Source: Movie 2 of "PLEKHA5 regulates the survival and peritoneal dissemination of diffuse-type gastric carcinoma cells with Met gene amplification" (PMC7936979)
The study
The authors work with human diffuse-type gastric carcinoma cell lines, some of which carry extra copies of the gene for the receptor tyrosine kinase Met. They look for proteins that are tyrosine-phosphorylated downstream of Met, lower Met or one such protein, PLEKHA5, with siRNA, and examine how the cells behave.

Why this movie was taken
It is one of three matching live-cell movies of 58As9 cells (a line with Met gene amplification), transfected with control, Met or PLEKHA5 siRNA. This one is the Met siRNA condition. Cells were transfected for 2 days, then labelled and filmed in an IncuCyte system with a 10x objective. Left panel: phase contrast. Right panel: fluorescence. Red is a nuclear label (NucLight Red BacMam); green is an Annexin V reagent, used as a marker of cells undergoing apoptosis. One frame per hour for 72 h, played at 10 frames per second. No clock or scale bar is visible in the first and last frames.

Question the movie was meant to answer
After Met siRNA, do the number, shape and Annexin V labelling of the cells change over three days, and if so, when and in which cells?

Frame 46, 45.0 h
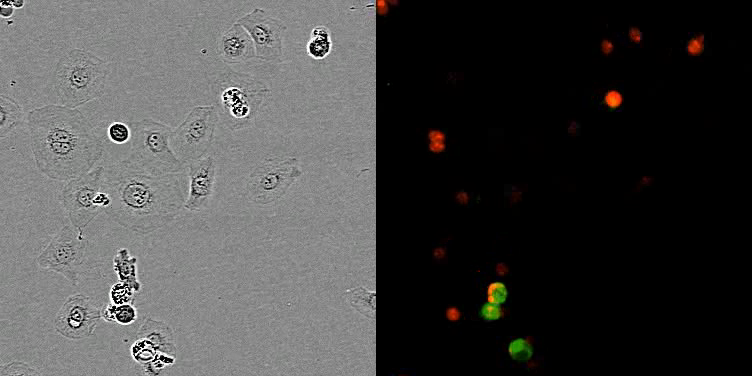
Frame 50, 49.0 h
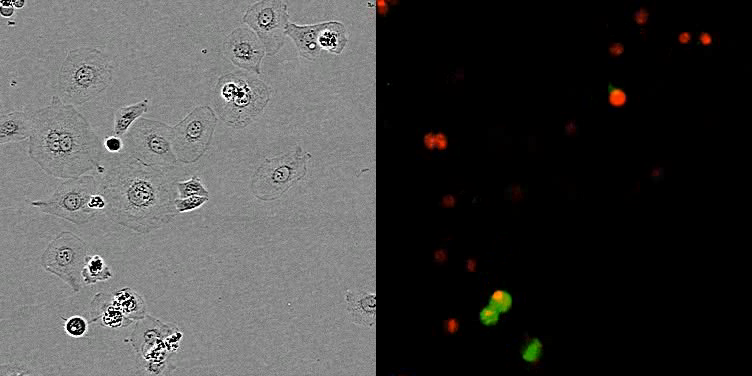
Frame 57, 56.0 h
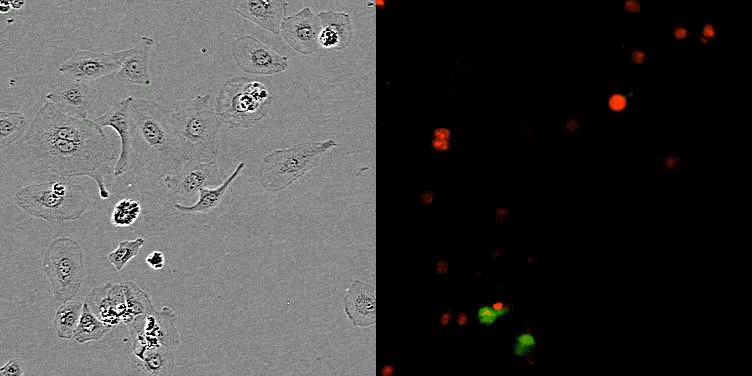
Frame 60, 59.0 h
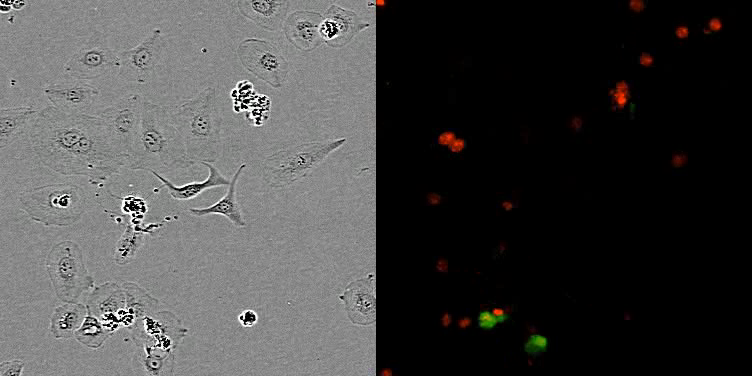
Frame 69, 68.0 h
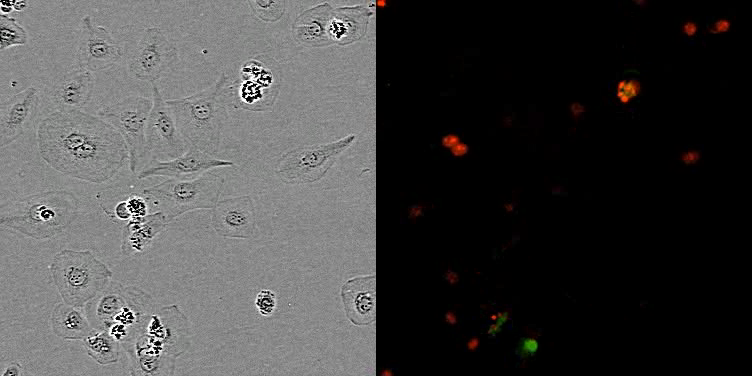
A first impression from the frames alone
A collapsed cell puts out long, branched processes that become beaded. Seen: the cell is fully spread at 55 h and a compact blebbing cluster at 56 h. At 57 h it carries long branching processes, one of which reaches the chronic blebber's attached product by 58 h, and by 59 h they are beaded as NucLight condenses. The processes are prominent after the compact stage, so they may be new outgrowth rather than simply fibres left behind on retraction. Known: some apoptotic cells form thin or beaded membrane protrusions (apoptopodia) that release apoptotic bodies. Inference: this could be such a programme in a carcinoma cell, unusually without detected Annexin V, or a failed attempt to respread. The background does not predict it.

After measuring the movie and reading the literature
Dying cancer cells ball up, then sprout threads
In three of fourteen collapsing stomach-cancer cells examined, one in each of three movies including the control, a spread cell balled up within an hour and by the next hourly picture carried thin threads or beads, which looks like a known kind of break-up of dying cells rather than an effect of losing Met.

The tests that would settle the claim could not be run: minute-scale imaging and caspase, actin or membrane reporters. What follows is order in hourly frames, not mechanism.

The observation is real. A large flat cell in the Met siRNA movie is spread at 55 h, compact at 56 h, and branched at 57 h. One branch reaches the small blebbing cell below at 58 h, and the branches are beads by 59-60 h. Drift, repeated frames and swapped order do not explain it. The nucleus already condenses at 56 h, before processes are visible. The lower-right ridge signal goes from 2.0 to 18.7 between 56 and 57 h.

The same order is seen in 3 of 14 collapses that I examined, one in each movie. In the PLEKHA5 siRNA movie a cell is compact at 4 h, radiates beads at 5 h and becomes strongly Annexin V positive. In the control a cell is compact with a condensed nucleus at 41 h and radiates filaments at 42 h. The census was by eye, partly guided by green signal, so it is not a rate. It does show that the event is not specific to Met loss, and that missing Annexin V in the target is not a feature of the process.

Several measurements speak against active outgrowth. All five traced tips lie at or inside the old cell margin, and the 56 h ridge signal is slightly above background in all three regions tested, so faint retraction fibres may have been there all along. Ten of fourteen collapses show no processes. A PLEKHA5 cell that sprouts at 71-72 h has no clearly condensed nucleus, and at 71 h it does not exceed the control value for leaving its earlier positions; it may be blebbing or respreading. The target's upper-left branch may be partly a neighbour's tail.

I favour late remodelling of a dying adherent cell, with extension or refilling along attachment sites (55%), over pure retraction fibres (30%) and failed respreading (12%), which this cell managed successfully at 6-10 h.

The source paper's Fig 3C shows these fields only every 24 h and does not mention the processes. The nearest known result is the 'footprint of death' in apoptotic adherent cells. Beaded apoptopodia are known in monocytes but were not found in two epithelial lines, and deaths missed by Annexin V are known. What may be new is only that phase-dark branches follow compaction in these cells. It is a new case of a known kind.

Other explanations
1. Retraction fibres / 'footprint of death', too faint at 56 h and then thickening and beading: about 30%. For: 5 of 5 traced tips at or inside the old margin; residual ridge at 56 h; body returns from (126,211) to near its old place (133,196). Against: ridge rises nine-fold in one hour at the lower right, after compaction.
2. Failed attempt to respread: about 12%. For: the same cell blebbed at 6-7 h and respread by 10 h. Against: the nucleus stays condensed and fades; no lamella forms. The 70-72 h PLEKHA5 cell may be this: it was knobbly at 55-62 h, rounded again, and its nucleus was not clearly condensed.
3. Neighbour's material: about 2% for the whole structure, plausible for the upper-left branch.
4. Imaging artefact: under 1%.

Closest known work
NEAREST: PMC12528690 (opened by passages), 'footprint of death' in A431, HeLa, HUVEC, MEF and A549. Same: apoptotic adherent cells leave branched membrane inside the old boundary that rounds into vesicles. Differs: it forms during retraction and exposes phosphatidylserine; here the phase-dark branches follow compaction. That order is all that is left as possibly new.
PMC4490561 (opened by passages): beaded apoptopodia in monocytes, radiating after blebbing; not found in its squamous and cervical epithelial lines.
PMC10563152 (opened by passages): in melanoma films, 70% of apoptosis events detected by morphology were missed by Annexin V. So Annexin-negative deaths are known.
PMC12817897 (abstract only): beaded apoptopodia in infected macrophages.
PMC7936979 (source, passages): apoptosis reported, processes not.

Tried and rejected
Frame swap, repeat or drift: rejected. Whole-mask ridge test: contaminated by body halo and neighbour tail, replaced by a check. Connected-object radius for the target and for the control cell: merges with neighbours, not used; the control's ridge count (496, 550, 735 px at 40, 41, 42 h) is likewise cluttered. The radius in the PLEKHA5 cell at 4-8 h includes the cell above it from 5 h. Weak green in the target as Annexin V: near bleed-through; control cell also near the limit (excess up to 24, with other nuclei in the disc). Annexin-negative death as a feature of the process: rejected by the PLEKHA5 cell. Met-specific effect: rejected by the control. My earlier view that the control cell had no compact stage was wrong. My earlier use of the 71 h PLEKHA5 cell as proof of outgrowth is withdrawn.

